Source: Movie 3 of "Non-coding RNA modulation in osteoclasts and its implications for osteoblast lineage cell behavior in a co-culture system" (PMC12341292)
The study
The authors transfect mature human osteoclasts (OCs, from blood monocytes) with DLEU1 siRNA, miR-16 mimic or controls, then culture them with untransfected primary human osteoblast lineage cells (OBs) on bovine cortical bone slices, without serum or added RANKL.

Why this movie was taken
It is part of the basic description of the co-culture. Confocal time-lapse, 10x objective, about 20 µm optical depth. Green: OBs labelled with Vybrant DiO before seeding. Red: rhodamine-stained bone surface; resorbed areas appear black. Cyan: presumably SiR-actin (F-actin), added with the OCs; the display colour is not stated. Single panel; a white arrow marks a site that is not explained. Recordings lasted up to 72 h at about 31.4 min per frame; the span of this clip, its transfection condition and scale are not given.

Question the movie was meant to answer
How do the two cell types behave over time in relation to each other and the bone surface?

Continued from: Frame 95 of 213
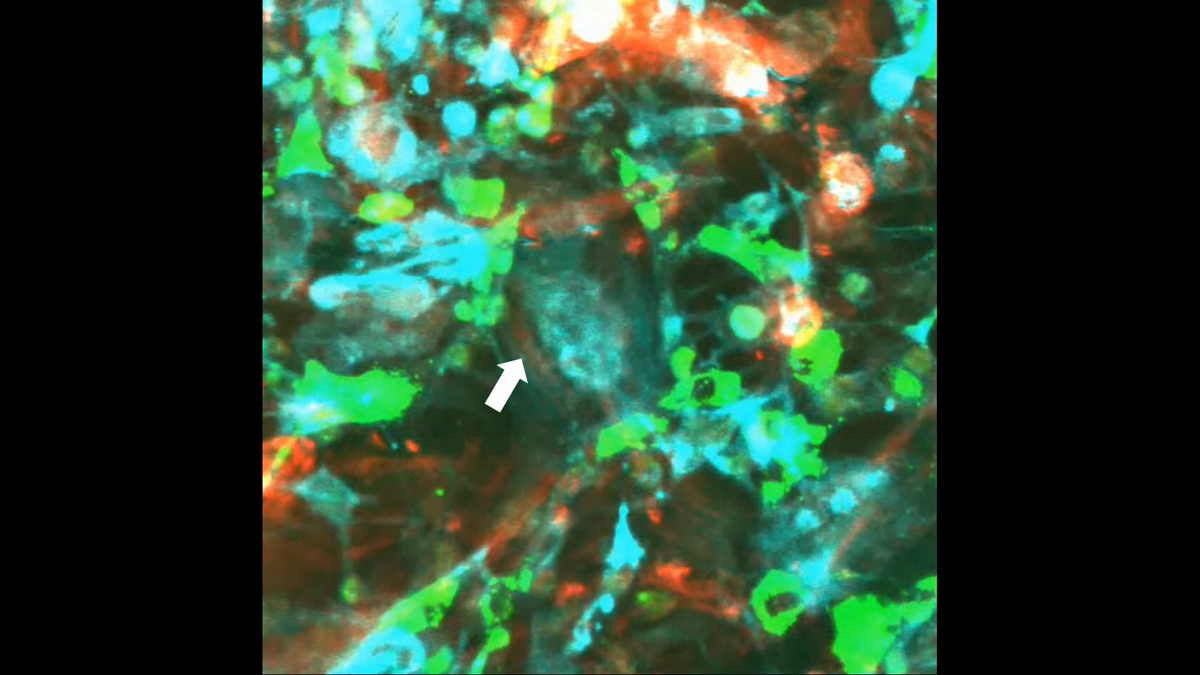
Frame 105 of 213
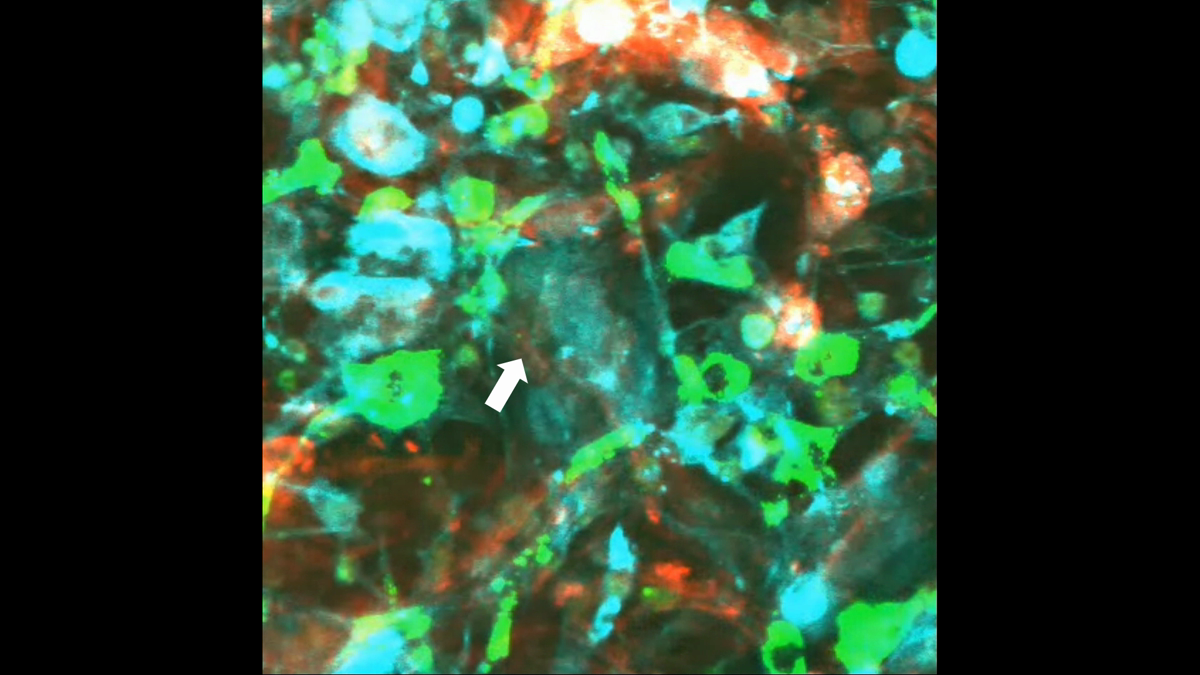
The arrowed osteoclast remains out of its sealing state. Its central F-actin patch thins early and spreads into a diffuse, uneven veil, with no belt re-forming, as expected if podosomes remain dispersed or the cell is flattening. Rhodamine shows faintly beneath, so its earlier belts have left no obvious pit.

Its collapsed neighbour's reach toward the osteoblast lineage column was brief: the fingers retract early into a blunt mass, which later pulls away. This favours protrusion and contraction over sustained traction on those cells. One osteoblast lineage cell below spreads toward the arrowed osteoclast, entering the border of the previously vacated surface.

Other osteoblast lineage cells are changing shape. The spindle near the rhodamine-bright body abruptly releases its trailing end and shortens beside an actin-rich cell, probably by rear detachment, while one at the arrowed osteoclast's base elongates along the ridge. The dark hollow beside the shortened cell deepens; ongoing resorption is possible, but loss of overlying actin could expose an older cavity.

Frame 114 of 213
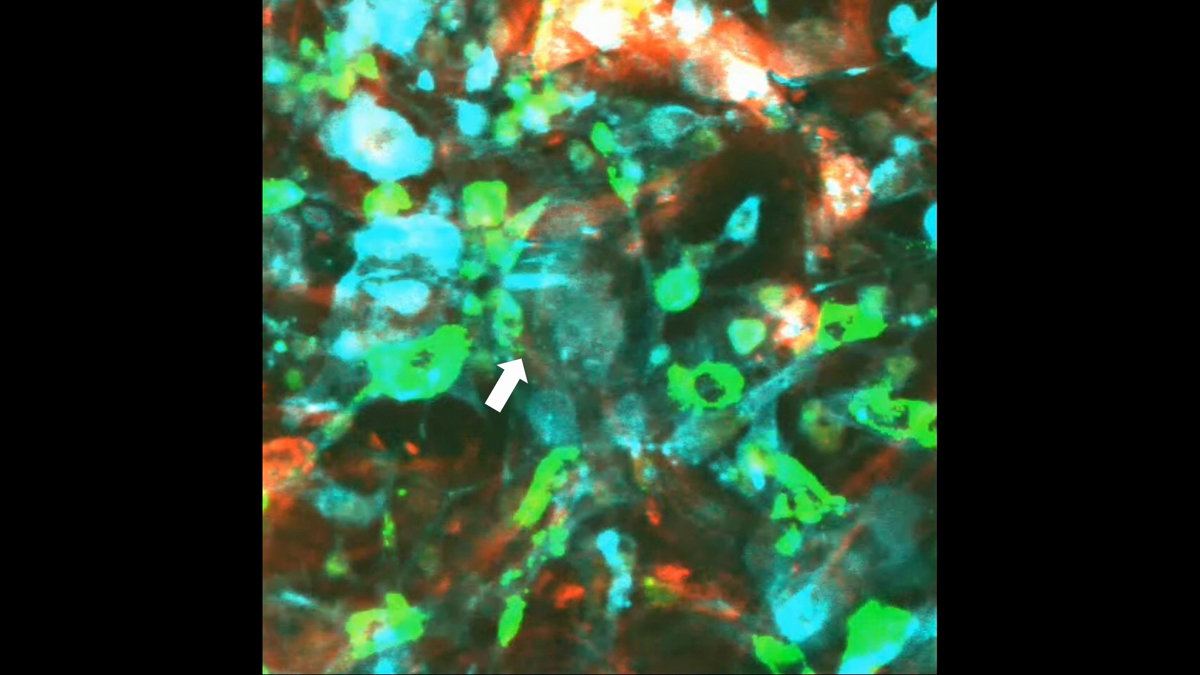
The actin-rich cell among the osteoblast lineage cells at the arrowed osteoclast's base, probably the larger fission body, changes from a compact patch into a branched, stretched cell. It first draws out an actin-rich arm, then extends it until it reaches the osteoblast lineage cell beside the rhodamine-bright body, while its DiO-labelled partner elongates the opposite way. Protrusion between two adhesion sites is likely, but the osteoblast lineage cell also shifts, so mutual pulling is possible.

The collapsed neighbour rebuilds parallel actin cables, and matching cables appear across the osteoblast lineage column at the arrowed osteoclast's border. They may be a renewed reach passing around or under those cells, or the arrowed osteoclast's own tension fibres; its belt does not return.

The shortened osteoblast lineage cell by the dark hollow rounds up and draws away from its actin-rich companion, consistent with weakening adhesion, but a thin strand carrying a small, dim DiO-positive body still links the two. Below the neighbour, a spread osteoblast lineage cell shifts toward the arrowed osteoclast, and the surface behind it looks darker, perhaps an older cavity uncovered.

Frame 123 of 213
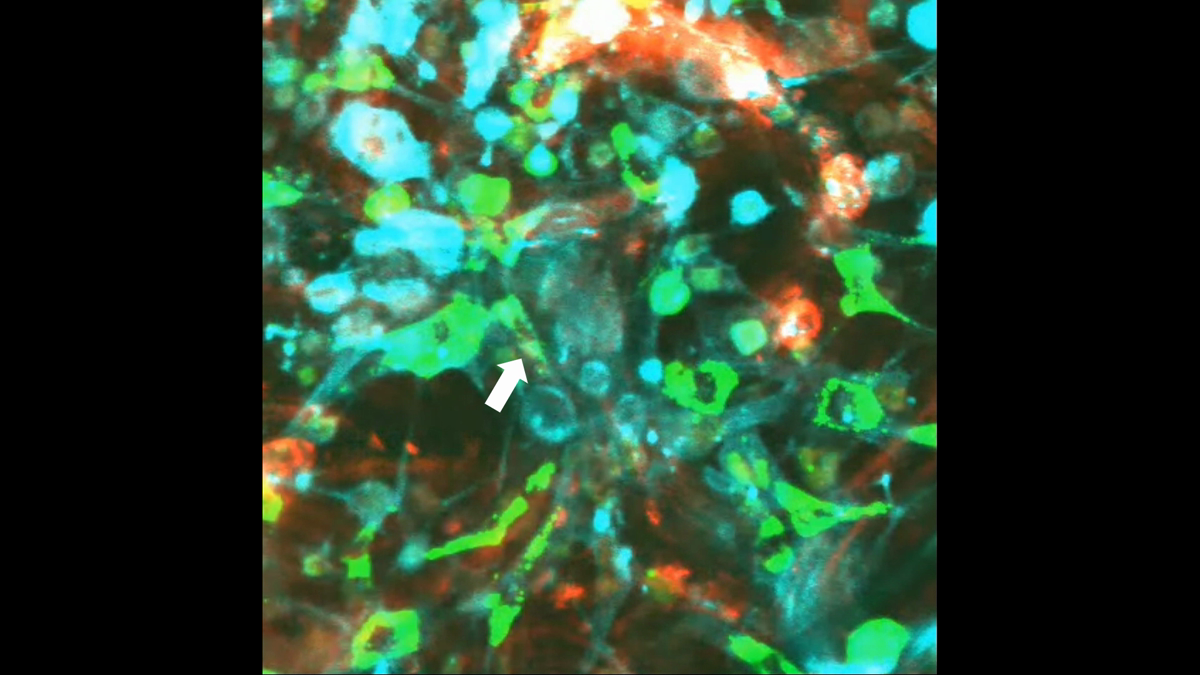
Contacts between the cells now turn over quickly, while the arrowed osteoclast stays out of its resorbing state. The cables at its border vanish early, its F-actin veil remains diffuse, and thin-rimmed round profiles sharpen at its base; these may be small rounded cells or new podosome rings, but none encloses a fresh dark area. The collapsed neighbour also loses its cables and gathers actin into separate masses, probably contracting again.

Osteoblast lineage cells become more migratory. The one beside the rhodamine-bright body holds contact until late, then detaches and draws out a long process on the far side. The branched cell's actin-rich arm broadens and fades as this happens, which weakens my mutual-pulling reading. At the arrowed osteoclast's base, a spindle bends and then stretches into a long, thin process toward the neighbour's dark surface. The spread cell above that surface extends toward the arrowed osteoclast, and another flattens beside the right-hand hollow. They line possible cavities, but matrix deposition is not shown.

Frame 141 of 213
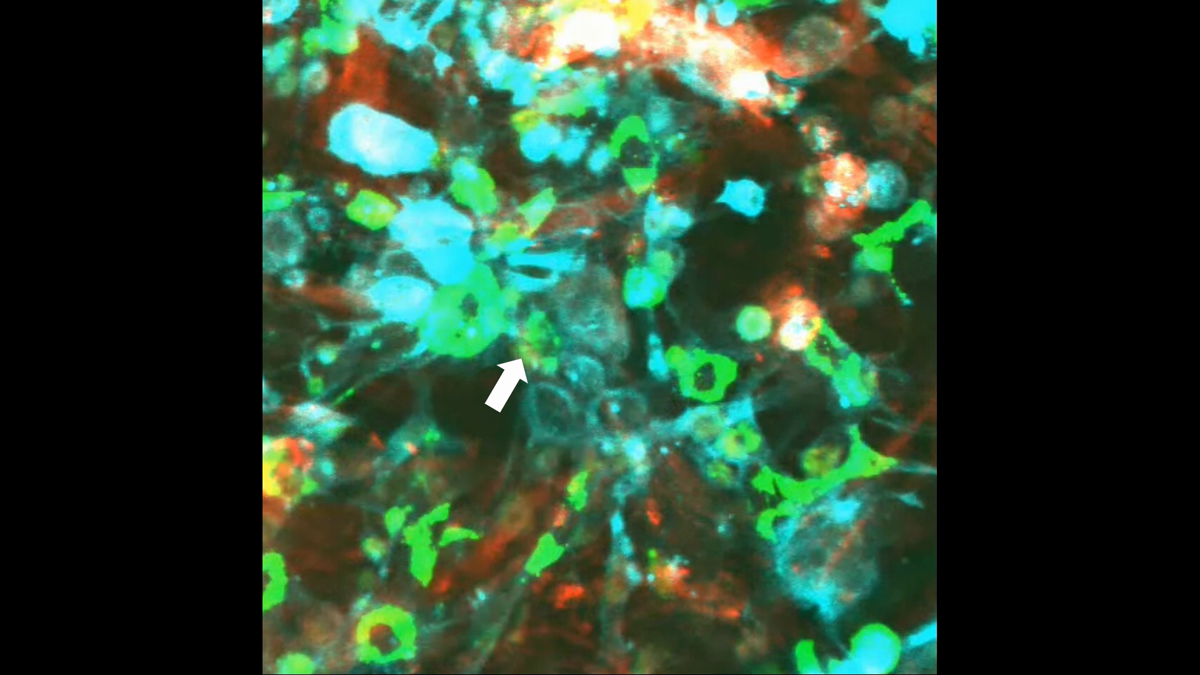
The osteoclasts are redistributing F-actin without forming a clearly complete sealing zone. The collapsed neighbour's masses first join through a broad fan, then condense into dense lobes beside its osteoblast lineage companion, while actin fingers reappear across the column. This supports renewed contraction of a connected cell, though several cells packing together could look alike. The companion draws in its trailing process and compacts, leaving only thin fibres over the dark surface. The arrowed osteoclast keeps its diffuse veil.

Below the right-hand hollow, a spread osteoclast gathers its cables into a broad, uneven actin rim late in the interval. It may be starting a sealing belt; rhodamine persists inside.

The osteoblast lineage cells keep migrating. The thin-walled one beside that hollow narrows, then quickly moves up to touch the rhodamine-bright body, leaving the dark surface more exposed. Another withdraws as its tail breaks into beads, probably failing adhesions. The spindle at the arrowed cell's base breaks into pieces that leave an irregular branched body; retraction or cell damage could explain this.

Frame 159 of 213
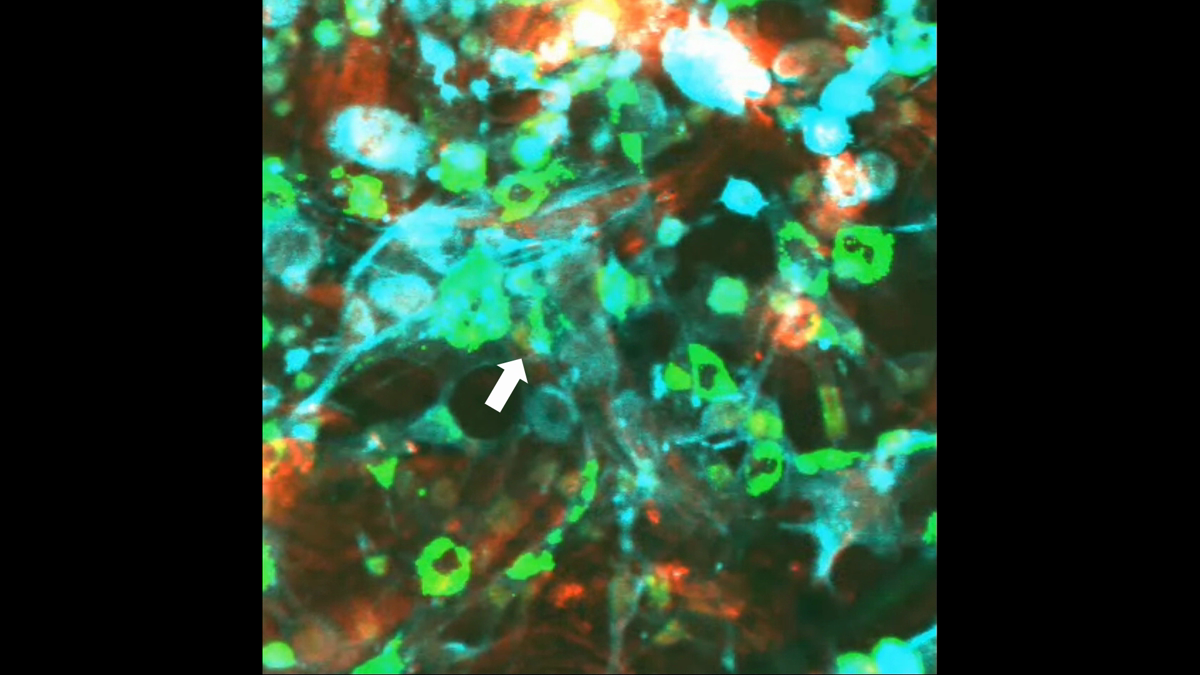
The osteoclasts still exchange compact contraction for spread tension rather than sealing. The collapsed neighbour keeps its dense lobes and fingers at first, then thins its actin late into long concave cables reaching the ridge and far border, as expected of a cell pulling on a few remote adhesions. Its osteoblast lineage companion stays put and becomes angular.

The osteoclast below the right-hand hollow does not complete a belt, so my sealing suggestion looks wrong: its rim quickly draws toward one side, leaving a spiky tail that partly respreads and contracts again.

The arrowed osteoclast's veil narrows and lengthens, exposing dark surface on its far side, while the hollow beneath the neighbour gains a sharp, round edge. Both could be older pits uncovered or outlined by shifting cells; active excavation is unproven.

Around the right-hand hollow, the osteoblast lineage sheet separates early: one part compacts, the other stretches along the border. A DiO-positive cell inside lengthens, while its neighbour above retracts to the rhodamine-bright body, probably reflecting traction and changing adhesion.

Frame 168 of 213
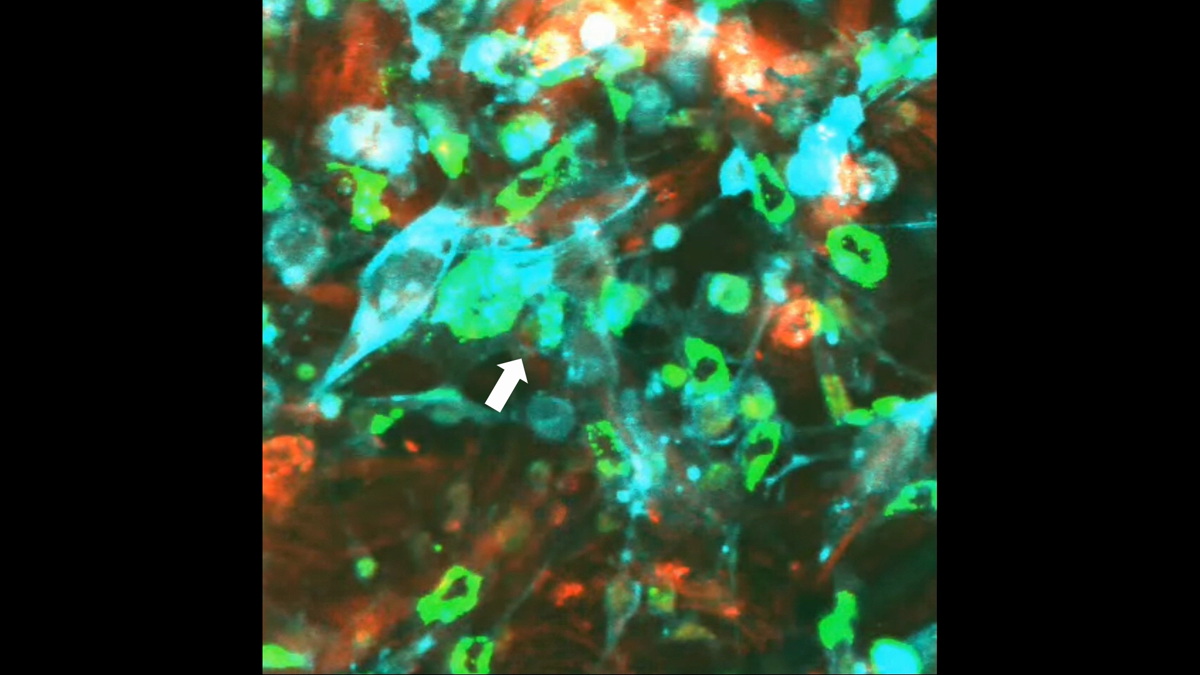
The collapsed neighbour pulls its remote adhesions into a tighter, polarised shape. Its far-border cable holds until late, then straightens inward with the rest of the cell body into a tapered, actin-edged sac still anchored at its lower tip. Actomyosin contraction around one lasting adhesion is likely, and no sealing ring forms.

The sharp round hollow beneath it disappears as an adjacent osteoblast lineage cell stretches a thin process across it. My pit reading is therefore weaker: cell borders may have made that edge, though the cell could also be covering an older cavity.

The osteoclast below the right-hand hollow lengthens its tail, sends an arm toward an osteoblast lineage cell, then loses most of both as its body moves away, probably rear release during migration.

Osteoblast lineage cells exchange partners. One leaves the rhodamine-bright body and elongates to touch a small actin-rich cell. The beaded strand below the arrowed osteoclast separates into two bodies that move apart, favouring two cells over one fragmenting cell.

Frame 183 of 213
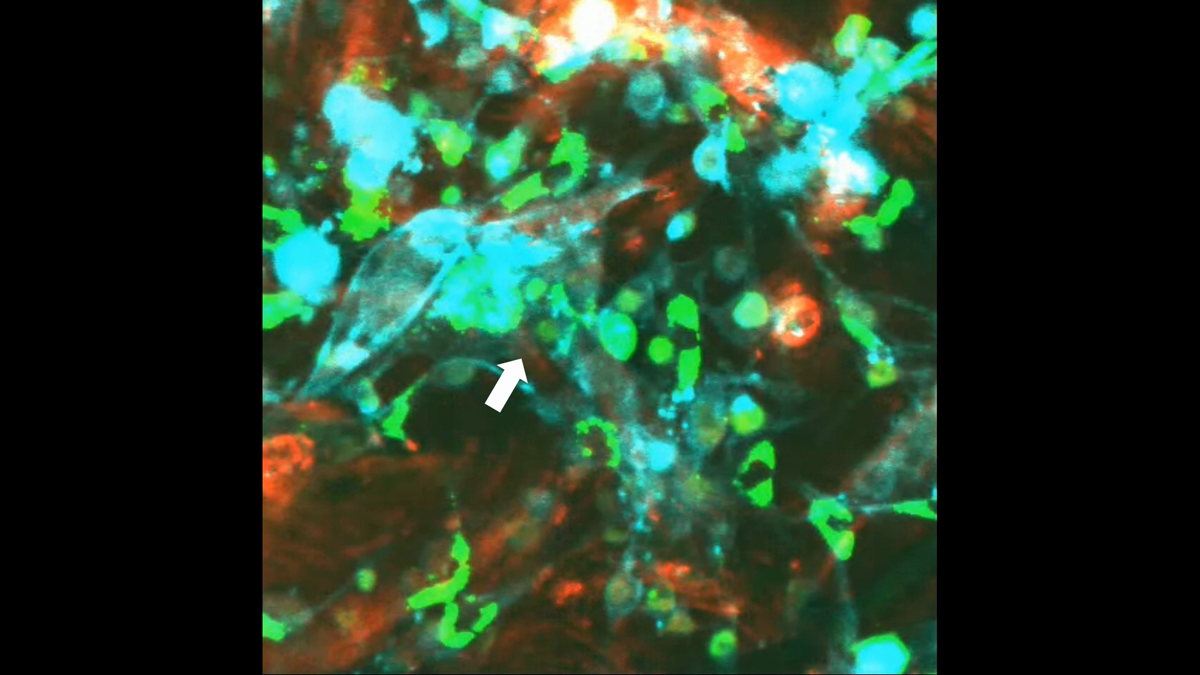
The collapsed neighbour releases some of the tension it had built. Its dense actin edges hold at first, then thin midway as the tapered sac flattens and widens, still anchored at its lower tip. Actin spreads over its osteoblast lineage companion, so the contractile cortex is probably relaxing as the cell respreads; no sealing ring forms.

Beneath it, the osteoblast lineage cell's straight process bows upward as its DiO-rich body slides toward one end, and a rounded dark area reappears under the arch. This favours cell borders, not fresh excavation, as the source of the hollow's edge, though an older cavity may lie below.

The osteoclast below the right-hand hollow loses its dense actin cap and becomes diffuse. An osteoblast lineage cell climbs steadily to its edge, drawing out a long trailing process; attraction or contact guidance could explain this. Another leaves the rhodamine-bright body and stretches along a thin strand bordering the hollow, while a third elongates toward the actin-rich mass on the ridge.

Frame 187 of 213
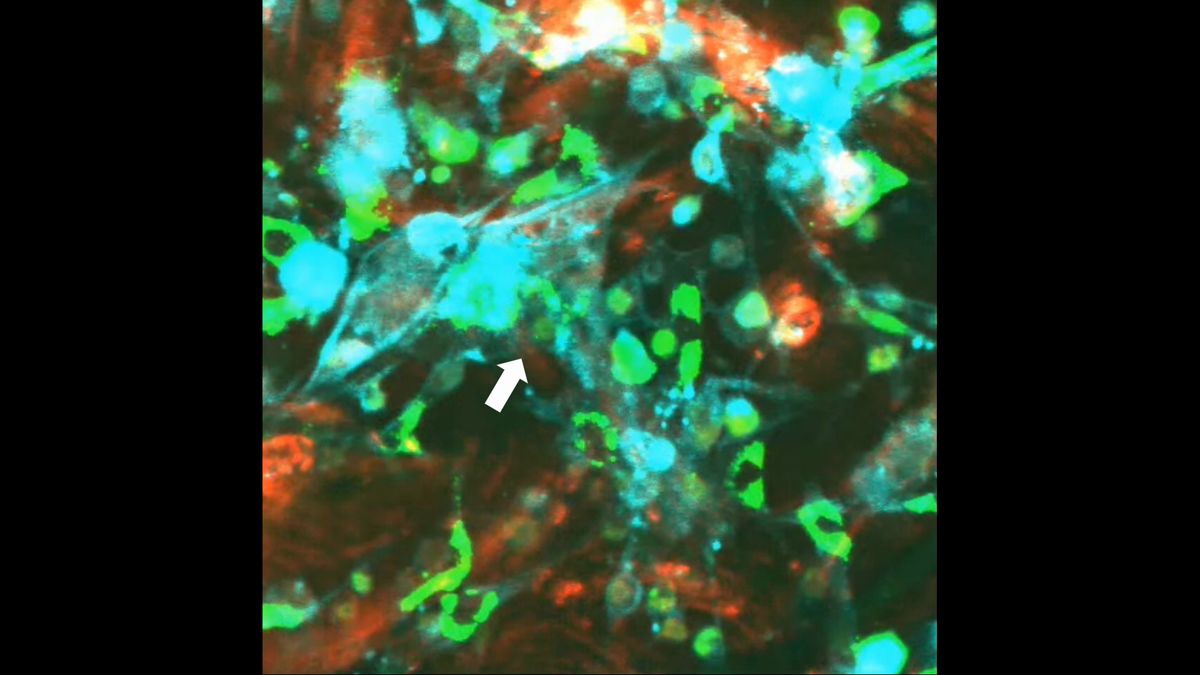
The collapsed neighbour re-tensions after its brief relaxation, between one recorded image and the next. Actin covering its upper edge gathers into a rounded knob and into straight, parallel cables running to the ridge, while the lower tip holds, consistent with actomyosin pulling between retained adhesions. No sealing ring forms.

Beneath it, the osteoblast lineage cell's arched process releases at its far end and shortens into a stubby extension toward the neighbour. The surface stays dark without the arch, so cell borders supplied its sharp upper edge but not the darkness itself; an older cavity or low-lying bone remains plausible.

On the ridge, an osteoblast lineage cell quickly flattens from a lobed spindle into a wedge moulded against the actin- and rhodamine-rich mass, suggesting firm adhesion to cell or matrix there. Its lower neighbour slides farther along its thin strand and leaves a rounded cell behind. Beside the osteoclast below the right-hand hollow, the climbing cell's trailing process broadens and fades but can still be traced, so its rear is probably loosening rather than fully released, as that osteoclast's actin partly regathers nearby.

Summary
Osteoclasts alternate between sealing, contracting and spreading on the bone, while osteoblast lineage cells attach, become migratory and repeatedly exchange contacts. The 213 frames hold only 62 different images, each shown about three times, and nothing changes after frame 187; at 31.4 min per image they would span about 32 h, if none were skipped.

At frame 1 many osteoblast lineage cells are round; by frame 44 most have flattened or elongated. The arrowed osteoclast's neighbour opens an actin ring (1–14), closes it almost completely (24) and enlarges it (32), then loses it and collapses (44–53), probably within two hours. It later cycles between compact masses and tension cables without resealing (to 187). The arrowed osteoclast repeatedly builds and loses an open belt, then disperses its actin by frame 95. These changes fit podosome turnover alternating with actomyosin contraction, although neither was measured. A third osteoclast appears to divide by fission (62–86), but its smaller part then fragments. Osteoblast lineage cells enter gaps, border dark hollows and keep changing partners, but no matrix deposition is shown. SiR-actin also stains osteoblast lineage cells somewhat (PMC12266958), so small actin-rich cells cannot be identified with certainty.

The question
The movie answers this partly. It clearly shows that both cell types are dynamic and in frequent, often short-lived contact. Osteoblast lineage cells extend into space as an osteoclast withdraws (44), line or cross dark surfaces (123–187), and touch osteoclasts in both sealing and contracting states. An osteoclast and its partner can also polarise in different directions while joined (62).

The relation to bone is less clear. Rhodamine persists inside several rings (14–62), which does not exclude shallow resorption because the dye reaches about 6 µm into similarly labelled bone (PMC5482982). In the companion actin and rhodamine movie, a black pit becomes fully visible only as the osteoclast leaves its ring. Here the floor exposed at frame 53 loses only about 15% of its rhodamine relative to nearby bone, and the dark hollow below it was already dark at frame 1. Deep, new excavation is therefore not shown at either place. The movie cannot show who signals to whom, or any effect of DLEU1 or miR-16.

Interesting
1. The arrowed osteoclast repeatedly builds open belts without leaving a clear pit (14–95). It may never seal fully, yet an open belt is not in itself a failure: in other work crescent-shaped sealing zones resorb while the cell digs a trench (PMC5482982). Here the belt stays in place and rhodamine inside keeps pace with nearby bone until frame 72, then dims. I am confident of the cycling, but not of the absence of resorption. Combining live actin and pH imaging with later pit-depth measurement would test this.

2. One osteoclast stretches a bridge that thins, thickens again and finally gives way (62–86, about 4 h at the stated interval), while DiO-labelled partners stay mainly with the larger body. The smaller body then shrinks and beads. Fission could redistribute nuclei and osteoblast contacts, or discard a failing part, since some fission products elsewhere hold apoptotic nuclei (PMC3349023). Confidence is moderate, since two apposed cells could look similar; membrane, nuclear and death markers with z-stacks would decide, and many events would show whether contacts predict the split.

3. Osteoblast lineage cells repeatedly contact and leave the rhodamine-bright body beside the right-hand hollow (72–183). The body itself hardly moves throughout, so it may be a fixed lump of matrix or debris as easily as a matrix-laden cell. It could attract the cells or offer firm adhesion; chance encounters remain possible, so confidence is low. Tracking contact times against random-motion models, identifying the body by immunostaining, and offering rhodamine-labelled bone particles without cells would separate these.

